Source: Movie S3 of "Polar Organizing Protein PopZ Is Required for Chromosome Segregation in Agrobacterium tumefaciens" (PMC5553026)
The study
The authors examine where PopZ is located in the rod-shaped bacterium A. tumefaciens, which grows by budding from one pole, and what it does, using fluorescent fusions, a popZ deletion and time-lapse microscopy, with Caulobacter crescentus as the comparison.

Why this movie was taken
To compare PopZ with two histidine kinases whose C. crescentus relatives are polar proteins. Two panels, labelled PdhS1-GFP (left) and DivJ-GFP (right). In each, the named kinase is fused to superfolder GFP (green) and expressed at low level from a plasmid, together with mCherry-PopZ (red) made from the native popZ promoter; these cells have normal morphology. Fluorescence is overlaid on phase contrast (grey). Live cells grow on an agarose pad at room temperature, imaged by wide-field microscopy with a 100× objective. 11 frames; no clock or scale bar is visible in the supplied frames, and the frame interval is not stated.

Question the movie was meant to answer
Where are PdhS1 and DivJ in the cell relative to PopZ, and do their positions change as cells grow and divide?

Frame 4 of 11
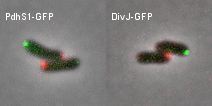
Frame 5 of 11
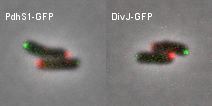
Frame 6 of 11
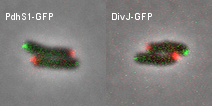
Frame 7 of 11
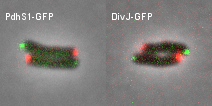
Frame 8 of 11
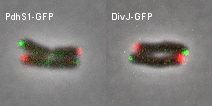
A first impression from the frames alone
Kinase accumulation acts like a slow record of pole age. In frames: after PopZ leaves a pole, kinase appears there only faintly and strengthens over several frames, yet remains weaker than the original cluster by the end; the pole vacated at frame 9 has no clear cluster by frame 11. Knowledge: in Caulobacter PopZ helps recruit DivJ. Inference: a gradual pole-maturation cue, or relief from exclusion by growth or PopZ, may set kinase load. Sisters would then enter the next cycle with unequal kinase.

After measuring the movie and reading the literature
Signalling proteins build up slowly at new-old poles
In two filmed Agrobacterium cells, one for each of two signalling kinases, the protein gathers slowly at the end that the organiser protein PopZ has left and is still dimmer than at the established old end when the film stops, as the paper's own figure cartoons already draw.

The tests that would decide the pole-age idea cannot be run here: lineages over several generations, native-level fusions, or cells with blocked polar growth. What follows rests on two wild-type cells, one per kinase.

Agrobacterium keeps PopZ at its growing pole. After division the daughter that inherits PopZ sends it to the other end, and the abandoned end becomes an old pole. In 2 of 2 such founder poles the kinase then appears slowly. By the local-background measure, PdhS1 rises from nothing at frame 2 to 0.54 of the resident cluster at frame 9 and 0.70 at frame 11; DivJ reaches 0.44 by frame 9 and then levels off or falls. Both emerge from noise at about frame 5, not frame 4. Clipping of the resident cluster makes the deficit a lower bound, and whole-cell brightness has no matching trend. Frames are 20 min apart.

One supporting argument fails. The pole vacated at frame 9 is blank at frame 11, but it is only 40 min old, when the founder pole was blank too.

Whether load records pole age is untested, and available evidence leans against it. DivJ plateaus. The resident PdhS1 cluster ends no brighter than it began. In cells lacking popZ, 5 of 16 foci rise slowly from background, so filling needs no PopZ; but both rising DivJ foci end brighter than an established one, and of 8 established foci only 3 grow. Crowded branched cells, possible bleaching and imperfect tracking weaken that test. For: the deficit does persist in both wild-type cells, and the resident DivJ cluster grows. I favour slow capture of a scarce, constitutively expressed fusion once the pole stops growing. This mechanism is inferred, and simple filling does not explain the DivJ plateau.

The paper already contains the observation. The cartoons of Fig. 3A-B draw the late, small spot, still smaller than the original at 160 min, and no spot at the freshly vacated pole. The text states accumulation after PopZ leaves. Fig. 6 restores the spot to full size before division, a small mismatch with these two cells. The age-record idea has a precedent in E. coli Tsr (PMC5957405; its source, Ping et al. 2008, could not be opened). What remains new is only the numbers for two cells. The finding is real but already drawn, and its interpretation is neither original nor tested.

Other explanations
1. Pole-age record carried over generations (the reader's title), 8%. Decisive tests that cannot be run here: several generations, native-level fusions, blocked polar growth. Available tests speak mostly against: resident PdhS1 cluster not growing overall; DivJ plateau; in S5, of 8 foci already established at frame 1, 3 rose and 5 fell or stayed flat, and 2 of 2 DivJ ramps passed the established one. Those S5 tests are weakened by crowding, branched cells, possible bleaching, and tracks that can jump. For: deficit remains in 2 of 2 wild-type cells.
2. Relief from PopZ exclusion as a necessary trigger, 5%: timing fits, but foci still form by ramps without popZ, and the authors reach the same conclusion.
3. End of polar growth as the start gate, about 60%, compatible with capture: the paper says foci do not occur at actively growing poles. Untested here.
4. Expression level, copy number or display alone, 10%: body signal has no matching trend, but expression as the setter of final load cannot be excluded.
Percentages are judgements and overlap.

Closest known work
Nearest for the observation: PMC5553026 (source, opened): same order, slow appearance and smaller spot drawn; not quantified.
Nearest for the interpretation: PMC5957405 (opened): E. coli receptor Tsr, bright stable old pole and dim filling new pole; states, citing Ping et al. 2008, that Tsr accumulates linearly with time and distinguishes old from new poles. Same idea; different protein and organism, no PopZ handover. PMC2575010 (Ping 2008) could not be opened.
PMC7003649 (opened): DivJ old pole, PdhS2 new pole in A. tumefaciens; no load-age result in passages read. PMC3236019 (opened): B. abortus PdhS marks the old pole and one daughter does not inherit polar PdhS; no kinetics in passages read. PMC3577659 (opened): kinase mutants; no localisation kinetics in passages read.
Left as new: only numbers for the two cells.

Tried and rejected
Contrast of the pole vacated at frame 9 with the founder pole: rejected, age-matched null. Display rescaling as sole cause: rejected. PopZ loss as necessary: not supported. Hand-picked S5 foci: replaced by all foci above a fixed contrast, which also showed that 5 of 8 established foci did not rise. A single peak-based ratio: replaced by two measures because the PdhS1 end value changes from 0.81 to 0.70 or 0.60.

